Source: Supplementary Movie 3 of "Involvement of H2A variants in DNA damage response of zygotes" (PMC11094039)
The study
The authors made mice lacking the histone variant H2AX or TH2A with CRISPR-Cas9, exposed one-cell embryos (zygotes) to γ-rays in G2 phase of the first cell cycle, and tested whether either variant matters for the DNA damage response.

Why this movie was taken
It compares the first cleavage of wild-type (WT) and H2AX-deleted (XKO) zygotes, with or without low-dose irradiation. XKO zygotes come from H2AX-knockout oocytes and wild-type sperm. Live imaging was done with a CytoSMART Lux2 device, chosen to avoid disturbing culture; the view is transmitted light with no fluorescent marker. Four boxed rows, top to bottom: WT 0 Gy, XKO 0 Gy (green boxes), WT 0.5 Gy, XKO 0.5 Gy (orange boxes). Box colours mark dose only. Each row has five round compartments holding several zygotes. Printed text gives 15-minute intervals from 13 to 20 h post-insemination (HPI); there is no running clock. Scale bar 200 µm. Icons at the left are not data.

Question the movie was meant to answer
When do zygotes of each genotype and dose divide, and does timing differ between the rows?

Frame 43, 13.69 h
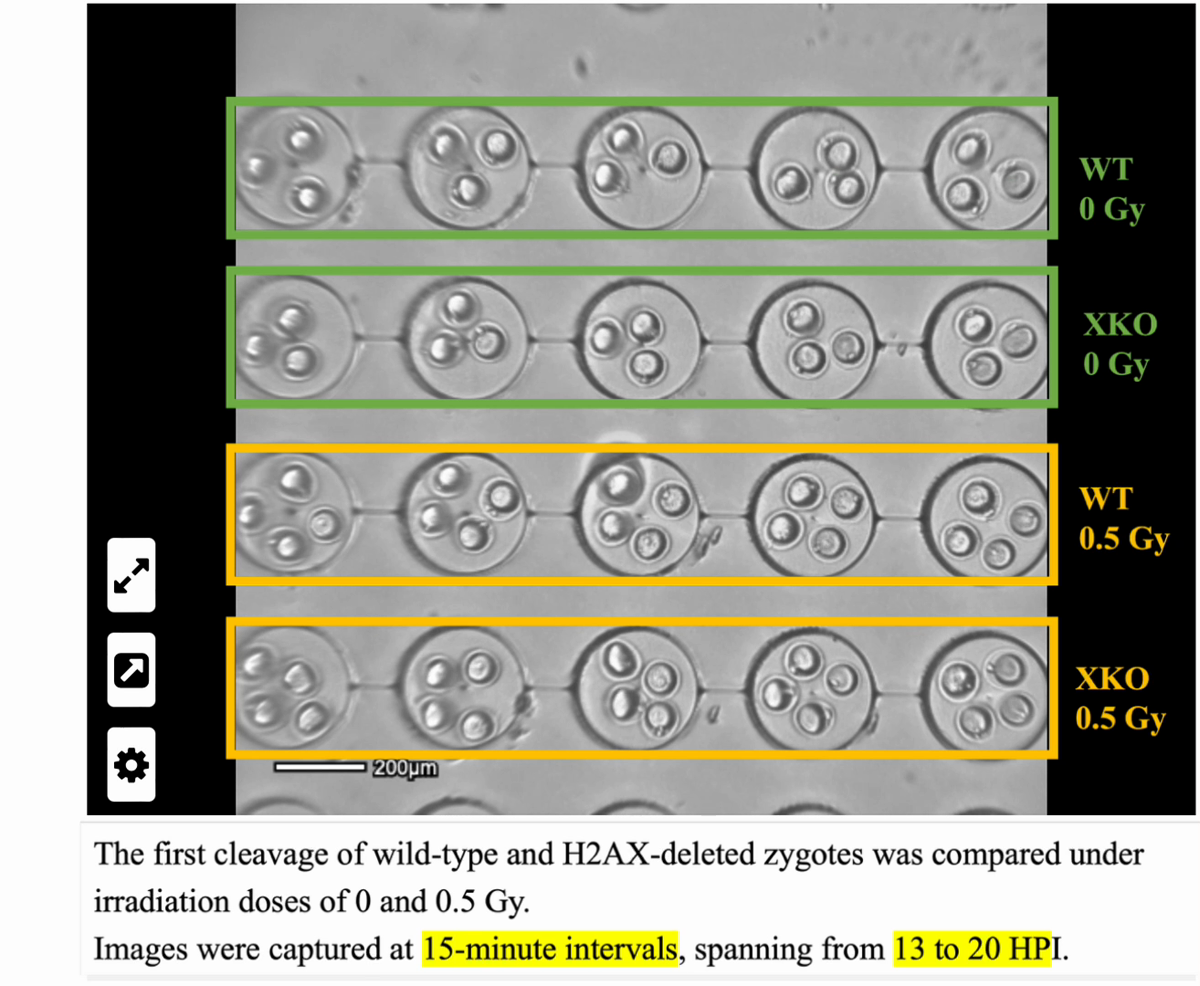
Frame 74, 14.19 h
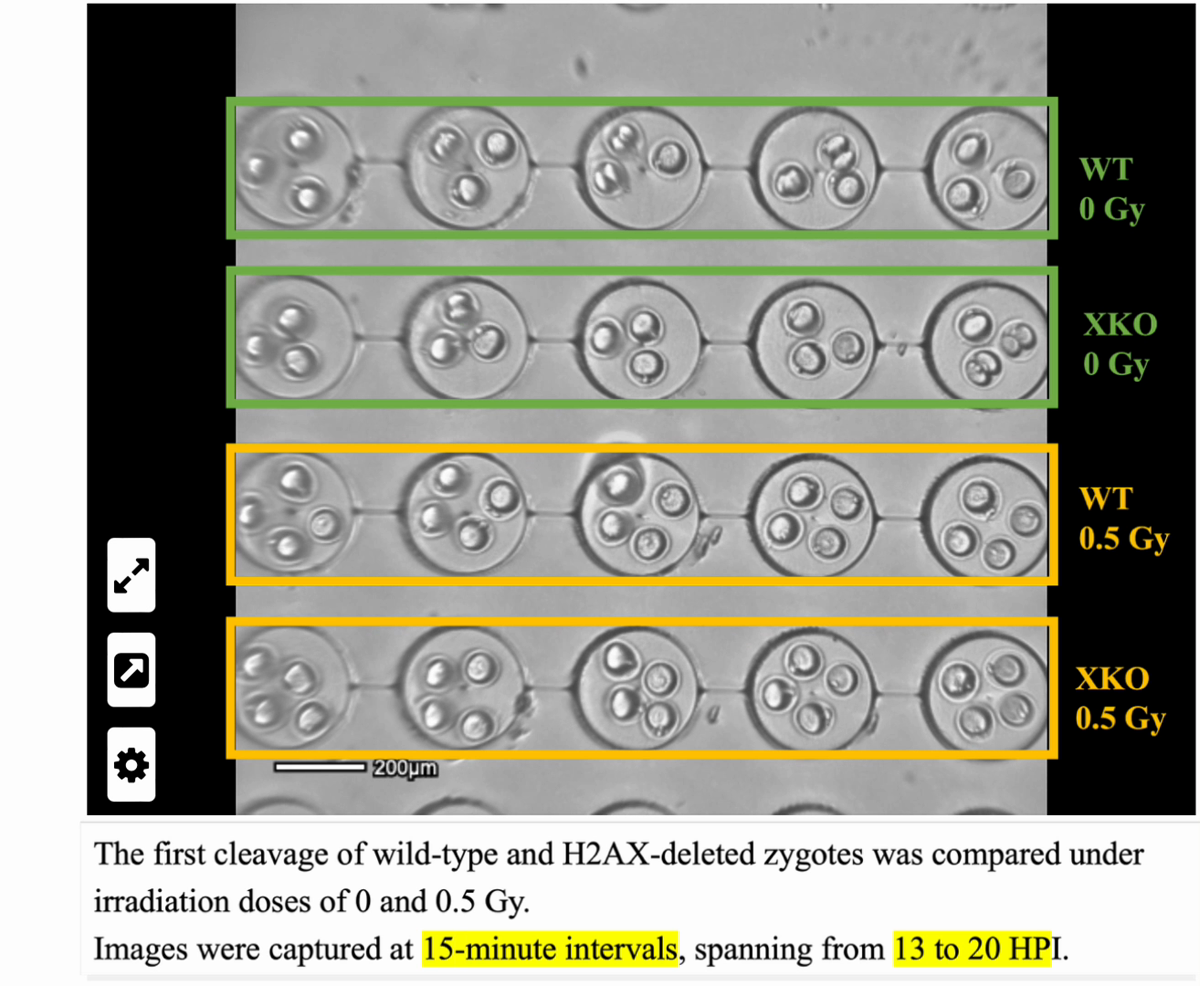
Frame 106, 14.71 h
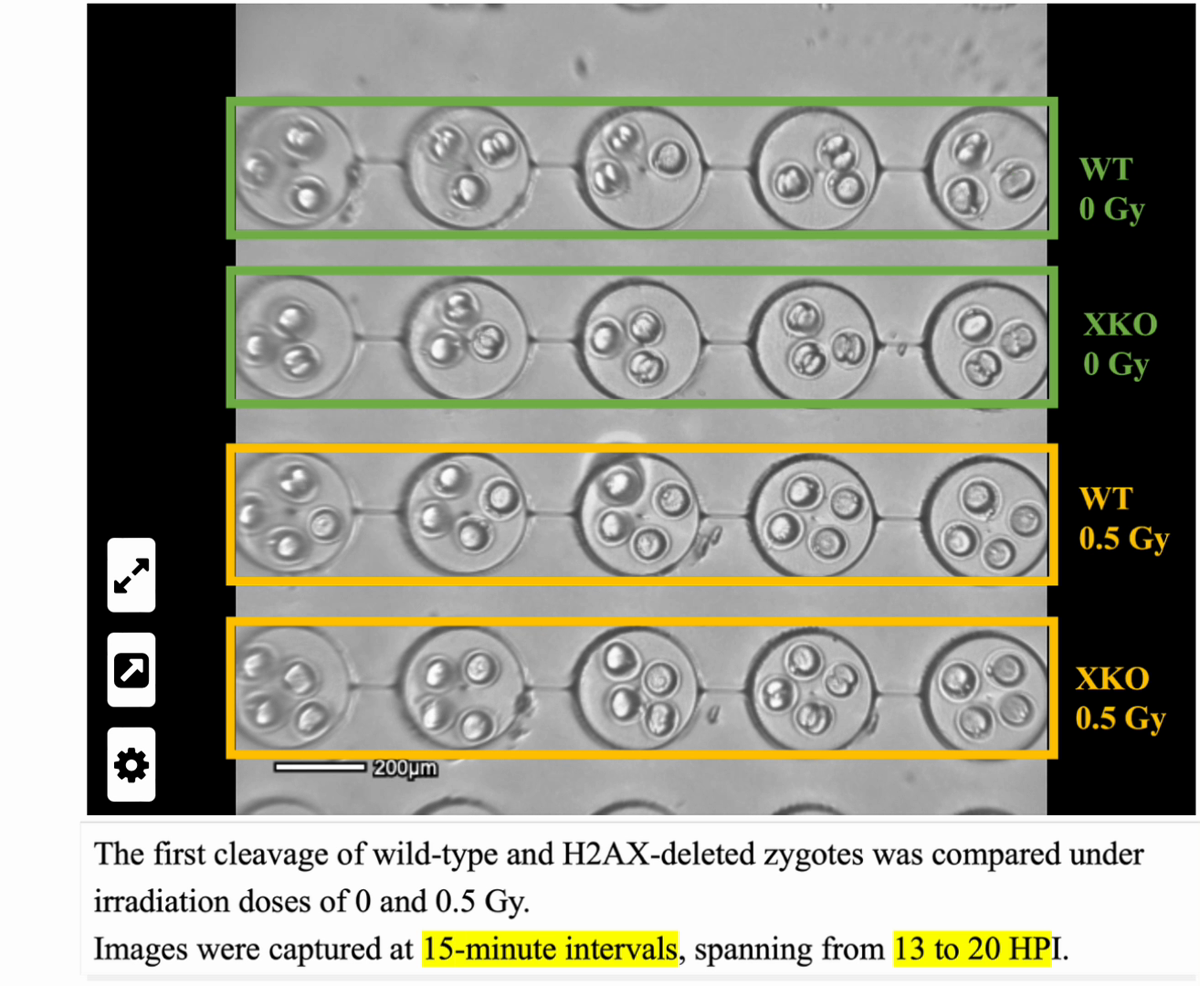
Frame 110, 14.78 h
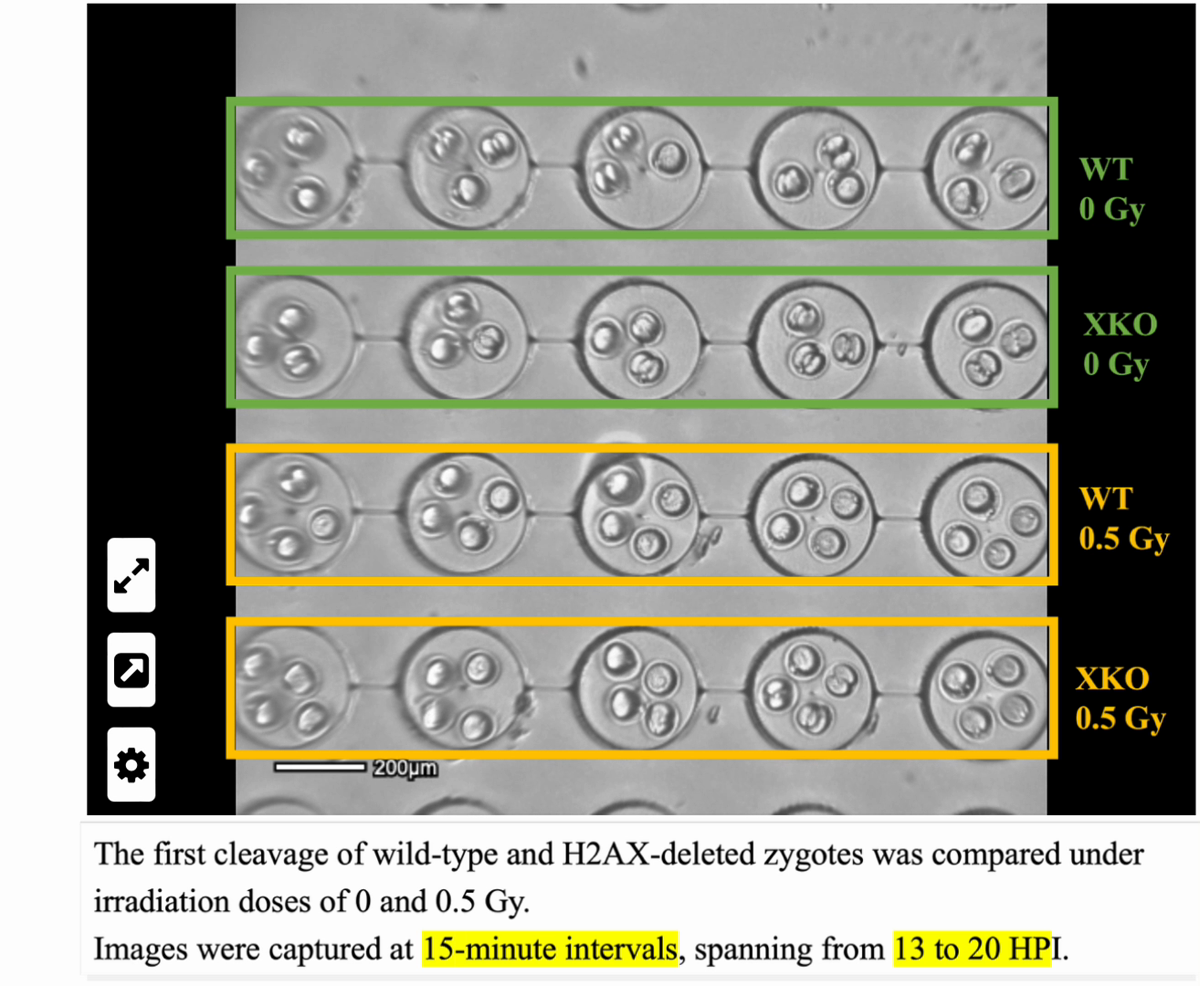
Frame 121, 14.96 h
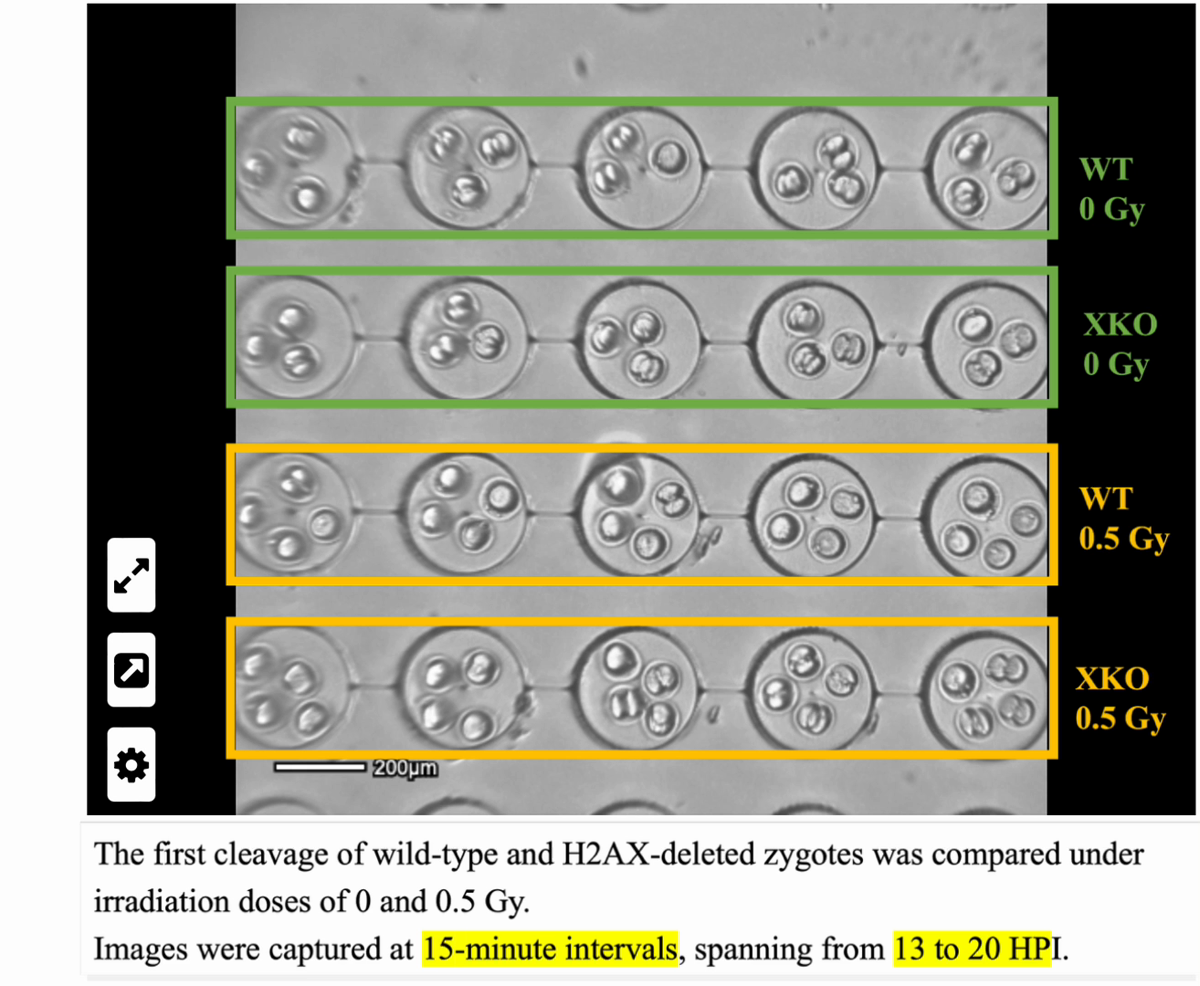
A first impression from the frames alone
Irradiated WT zygotes cleave as a nearly parallel wave about an hour late, suggesting a timer-like hold. By the approximate note counts, WT controls reach about 5, 9, 12 and 14 of 15 at 14.19, 14.71, 14.96 and 15.48 h. Irradiated WT reaches about 7, 14 and 17 of 20 at 15.48, 15.99 and 16.49 h. The early, middle and late parts of the curve all seem to move by roughly an hour, apart from a straggler near 18.56 h. If release depended on each cell repairing its own random number of breaks, the curve should also broaden. A similar shift in most cells suggests a common delay, perhaps decay of ATM signalling or a fixed time to rebuild CDK1 activity. This mechanism is inference, and the groups are small.

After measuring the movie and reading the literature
Low-dose radiation delays first embryo division uniformly
After a small radiation dose, one-cell mouse embryos divide about an hour late as a roughly intact wave, but that shape cannot reveal a fixed timer, and the wave spreads out at twice the dose.

Mechanism first: what releases these embryos cannot be tested in unmarked transmitted-light movies, because break number is not seen in any dividing cell. What can be tested is the shape of the delay.

In this movie 20 of 20 irradiated and 15 of 15 control wild-type zygotes cleave, the irradiated ones about 1 h later. The tenth to ninetieth percentiles shift by 0.97-1.12 h; after aligning medians the curves are indistinguishable (KS p=0.999), though the SD ratio, 1.17, has a wide interval (0.55-2.64). Manual and automatic times agree in 34 of 35 cells. The observation is confirmed.

The delay repeats in 2 of 2 further movies scored. Movie 4 shows no broadening (SD ratio 0.86; 15 control, 26 irradiated cleaved). Movie 2 leans towards broadening (1.40, p=0.07; 34 and 20 cells). The pooled published curves, read by eye, are near-parallel at 0.5 Gy (scale ratios 1.06 and 1.03).

A timer does not follow. At about 18 breaks per cell, delay proportional to break number would widen the wave by 7%, and waiting for the last repair by 17%; this movie had about 5% power to see either (model assumptions are mine). Parallel shift is therefore expected under repair-limited release too.

Dose evidence leans against a timer without closing the question. In Movie 2, 1 Gy is broader than control (SD ratio 1.85, 1.44-2.45, p=0.0009; 36 of 38 cleaved against 34 controls). The pooled 1 Gy curve is later and wider than 0.5 Gy (10-90% width 2.77 vs 1.53 h), and 10 Gy gives two waves. H2AX loss shortens the arrest in the published curves. Against this, 0.5 and 1 Gy medians within Movie 2 are the same (16.0 and 15.875 h, p=0.33), and their spread difference is unresolved (BF p=0.15). The first tenth of cells also leave at similar times at both doses. Foci are near baseline 2 h after 0.5 Gy, but also by 4 h after 10 Gy, when most embryos stay arrested, so clearance of visible foci is not sufficient for release. A hybrid of minimum hold and variable tail remains possible (18%); a pure timer is unlikely (7%).

The paper already reports the one-hour delay, plots it and attributes dose dependence to repair time. PMC3171706 describes near-synchronous, dose-dependent release below a break threshold in somatic cells. What remains is a modest reanalysis of spread, limited to wild-type zygotes in three movies and two published figures.

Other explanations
1. Fixed timer as the whole delay. For: near-parallel shift at 0.5 Gy; equal 0.5 and 1 Gy medians in Movie 2. Against: broadening at 1 vs 0 Gy in Movie 2 (34 and 36 cleaved cells), longer and wider pooled 1 Gy curve, two waves at 10 Gy. About 7%. 
2. Hybrid: fixed minimum hold plus a dose-dependent tail. For: equal early release at 0.5 and 1 Gy; arrest outlasting foci at 10 Gy. Against: a threshold with lucky early cells gives the same shape; curves read by eye in half-hour bins. About 18%. 
3. Memoryless, highly variable per-cell delay. Against: would give SD ratio about 1.87, detectable at pooled sample sizes and not seen at 0.5 Gy. About 3%. 
4. Delay within mitosis rather than G2: not tested; independent of shift versus broadening. 
5. Artefact of focus, position, scoring or interpolation: against, automatic agreement 34/35, 89/90 and 40/41 and repetition. About 2%. Chamber position and treatment remain confounded because rows are treatments.

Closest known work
PMC11094039 (source; opened): same experiment, same 1 h delay, curves plotted and explained by repair time; no width statistic. 
PMC3171706 (opened), nearest outside paper: in somatic cells 'most cells undergo arrest and are released within a similar time frame, with the duration of arrest being dose dependent', release at about 10-20 breaks. Same: near-synchronous release without a timer. Differs: not zygotes. 
PMC2924841 (opened): damage-signal threshold for G2 arrest in human fibroblasts; fixed cells. 
PMC3769350, PMC7505953 (search openings only): oxidative damage causes G2/M arrest or delay in mouse zygotes. PMC8998204 (opening only): cleavage of damaged mouse embryos. 
Left as new: only the width comparison and the power argument, a reanalysis rather than a finding.

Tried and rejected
First crops were vertically offset and remade. Dropping the irradiated straggler or the last cell of each group did not change the result (BF p=0.65, 0.70). 'No broadening means no repair-limited release' was rejected by simulation. I had called the dose effect decisive; the within-movie 0.5 vs 1 Gy comparison is inconclusive and focus clearance fails to predict 10 Gy release, so I lowered the probability from 85% to 70%. One blurred zygote in each of Movies 2 and 4 was excluded. Uncleaved by the last exposure shown on the strips (about 18.5 h): 2/38 at 1 Gy (Movie 2) and 1/27 at 0.5 Gy (Movie 4); SDs omit these, medians and percentiles of the full sets include them. Automatic XKO vs WT at 0.5 Gy in this movie: p=0.07 (20 each), not significant.

